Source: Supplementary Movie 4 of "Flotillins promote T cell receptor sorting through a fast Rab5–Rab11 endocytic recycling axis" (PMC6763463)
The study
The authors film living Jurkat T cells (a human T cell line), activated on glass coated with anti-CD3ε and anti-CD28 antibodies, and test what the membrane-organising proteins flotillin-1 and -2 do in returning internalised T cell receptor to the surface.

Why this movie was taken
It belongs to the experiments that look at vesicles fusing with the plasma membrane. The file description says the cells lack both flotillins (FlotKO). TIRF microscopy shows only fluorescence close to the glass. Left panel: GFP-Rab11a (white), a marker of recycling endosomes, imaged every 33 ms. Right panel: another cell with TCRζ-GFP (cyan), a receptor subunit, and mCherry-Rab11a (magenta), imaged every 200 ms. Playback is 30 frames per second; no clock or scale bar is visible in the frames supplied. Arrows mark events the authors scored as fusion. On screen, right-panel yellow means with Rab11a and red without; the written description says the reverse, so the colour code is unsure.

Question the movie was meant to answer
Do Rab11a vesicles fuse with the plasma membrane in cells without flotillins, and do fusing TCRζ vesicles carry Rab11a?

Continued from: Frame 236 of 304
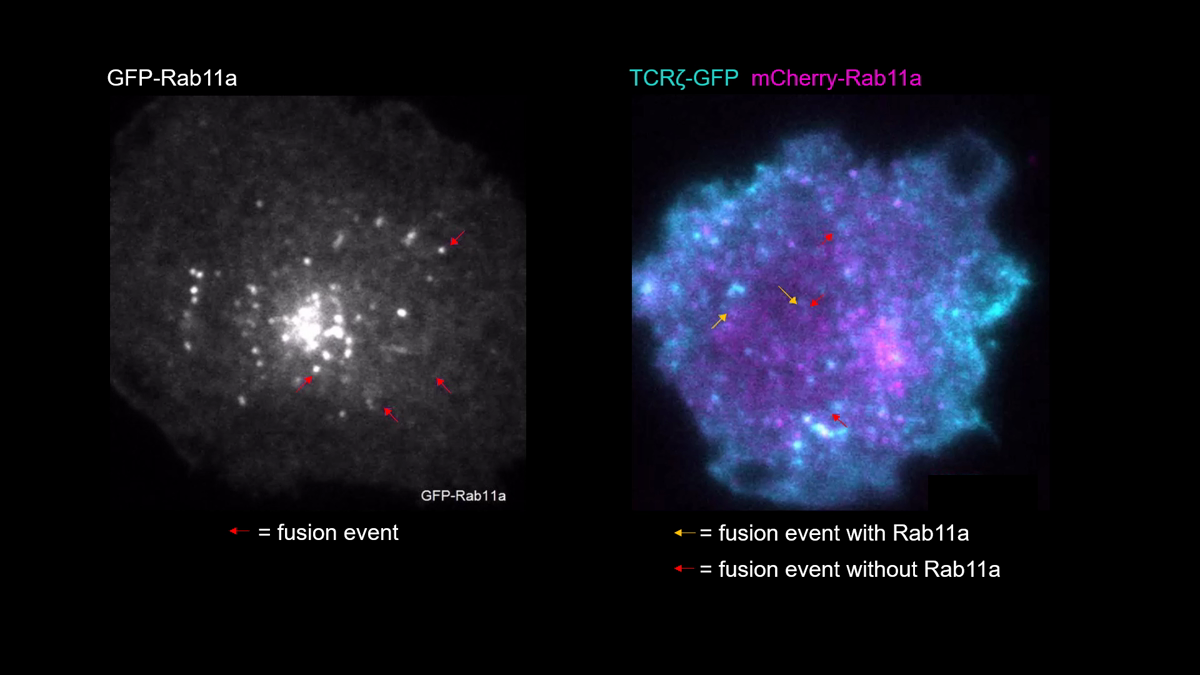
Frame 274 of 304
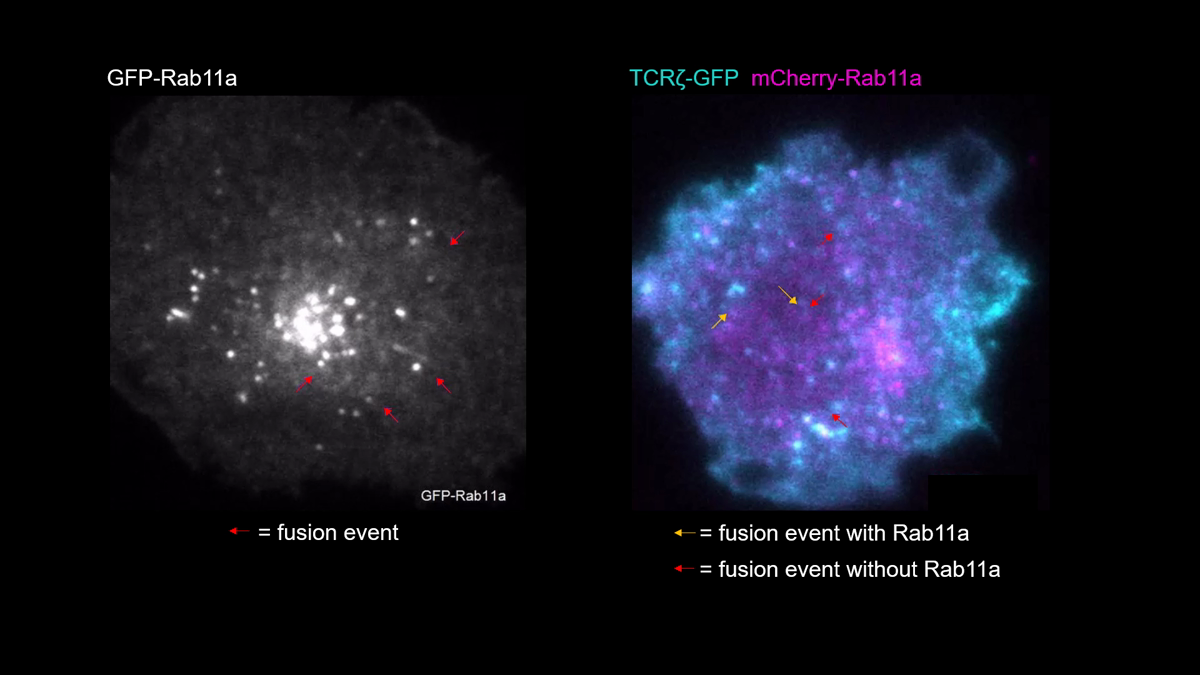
The first flotillin-lacking cell fuses its long-docked Rab11a carrier at the upper marked site early in this interval of about 1.3 s. The vesicle, nearly immobile since it arrived, is still bright in one acquisition and in the next has collapsed into a faint, much wider cloud at the same place, which thins over about 0.3 s; nothing returns there. Retreat from the glass would dim the spot without raising the signal around it. The cloud is weaker than an earlier one in this cell, as expected of a dimmer, probably smaller carrier. The carrier beside the pericentriolar pool behaves differently: it dims and a punctum then lies slightly closer to the pool, which favours movement over fusion.

Delivery continues. From the right-hand marked site two carriers emerge in succession at the same point and move inward along the same path; the second catches the first, and the pair becomes a single bright body, perhaps by fusing with each other, while a faint tubule extends nearby. Shared direction and origin suggest one microtubule. At the opposite periphery, a hazy patch sharpens into a bright elongated carrier, probably an endosomal tubule rising toward the glass rather than fusing.

The second cell's held picture adds nothing.

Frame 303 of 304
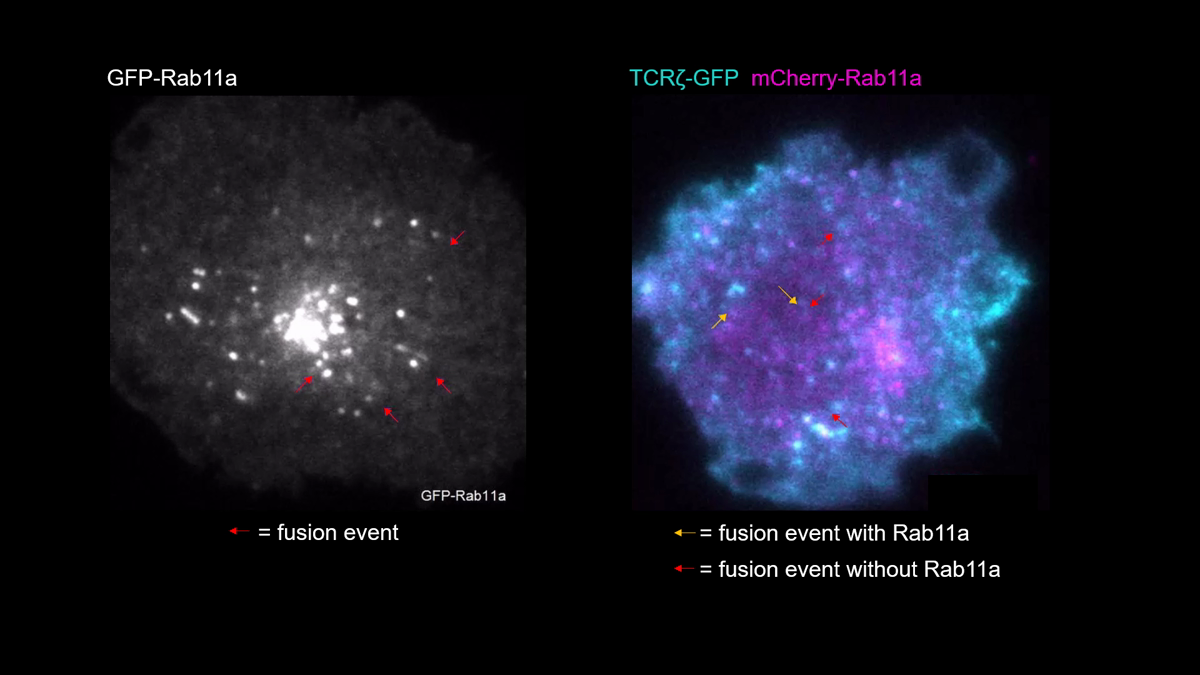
The first flotillin-lacking cell ends the movie still supplying Rab11a carriers to the contact membrane, with no convincing new fusion in this last second or so. Beside the marked site near the pericentriolar pool, a bright carrier appears within about 0.2 s and then stays put, as expected of tethering or docking. The pool itself becomes brighter and more compact, probably as endosomes gather or rise toward the glass. In the upper group, one vesicle dims over several tenths of a second without a cloud, which favours retreat over fusion. At the opposite periphery, the elongated carrier shortens, then lengthens at a new angle, as a flexible endosomal tubule might, while the tubule near the right-hand site persists beside a stationary vesicle.

The second cell's picture remains held. Overall, several Rab11a fusions are well supported without flotillins, and TCRζ reached the surface both from carriers rich in Rab11a and from one with little of it. Without control cells, this movie cannot show whether fusion is less frequent.

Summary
T cells return internalised receptor in recycling vesicles. Rab11a marks many of these and helps tether them before SNAREs drive fusion. The display repeats about one frame in five and apparently skips a similar number, so times hold on average. In the first flotillin-lacking cell (about 10 s), Rab11a carriers line up and shift between the pericentriolar pool and the periphery, probably along microtubules; near the right-hand mark they run inward along one path. Docked carriers collapse into widening, fading clouds at about 1.7 s (lowest mark), 6 s (beside the pool) and 8 s (upper mark), and at about 5.4 s at an unmarked site. Elongated carriers appear late.

In the second cell (about 40 s), TCRζ carriers dock, then empty receptor as spreading haze. The clearest are at about 7.5 s (central, modest Rab11a), 13.5 s (central, Rab11a-rich), 15 s (lower, Rab11a-rich) and 31 s (upper, Rab11a-rich). The picture is held from frame 202, so later behaviour is unknown.

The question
The movie answers both parts qualitatively. Rab11a vesicles fuse without flotillins: three of the four marked sites in the first cell show a cloud replacing a docked vesicle (frames 51–60, 180–183, 244–250), and an unmarked one does so at 162–164. At the fourth site only moving carriers are resolved.

Fusing TCRζ carriers often carry Rab11a, but not always strongly. Three marked fusions (frames 66–71, 73–77, 155–158) and probably two unmarked ones (104–109, 151–154) involve Rab11a-bearing carriers. The vesicle fusing at 37–40 has only modest Rab11a, and a peripheral punctum that probably fuses at 72–75 has almost none. The strong Rab11a events lie at red arrows, so the written description fits and the on-screen key appears reversed, although the peripheral mark also lies near an earlier carrier with both markers. Without control cells, the movie cannot show whether flotillin loss changes fusion frequency or Rab11a content.

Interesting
Rab11a leaves some second-cell carriers just before receptor spreads: by one acquisition at 156, 105 and 75. Rab11a may be released as tethering gives way to fusion, so a carrier sampled late could look Rab11a-negative. The order is clear at 156 but reversed at 68–71, and the two markers may not have been imaged simultaneously. Faster simultaneous two-colour TIRF with a pH-sensitive receptor tag would time release.

The prominent carrier near the second cell's pool loses Rab11a over seconds, then its TCRζ halo broadens abruptly at 167 while a core remains. This could be partial or transient fusion that keeps much receptor aboard; overlapping vesicles are an alternative. Confidence is low from one event. The same pH-sensitive tag with brief external acidification would reveal an open pore.

The first cell's Rab11a pool changes from haze to a bright, clustered mass (frames 1, 147, 303), but the signal across the cell also roughly doubles. The recycling compartment may approach the contact membrane, or the whole cell may press closer to the glass. The change of form is clear; its cause is not. A centrosome marker and a membrane dye with volumetric imaging would separate these.

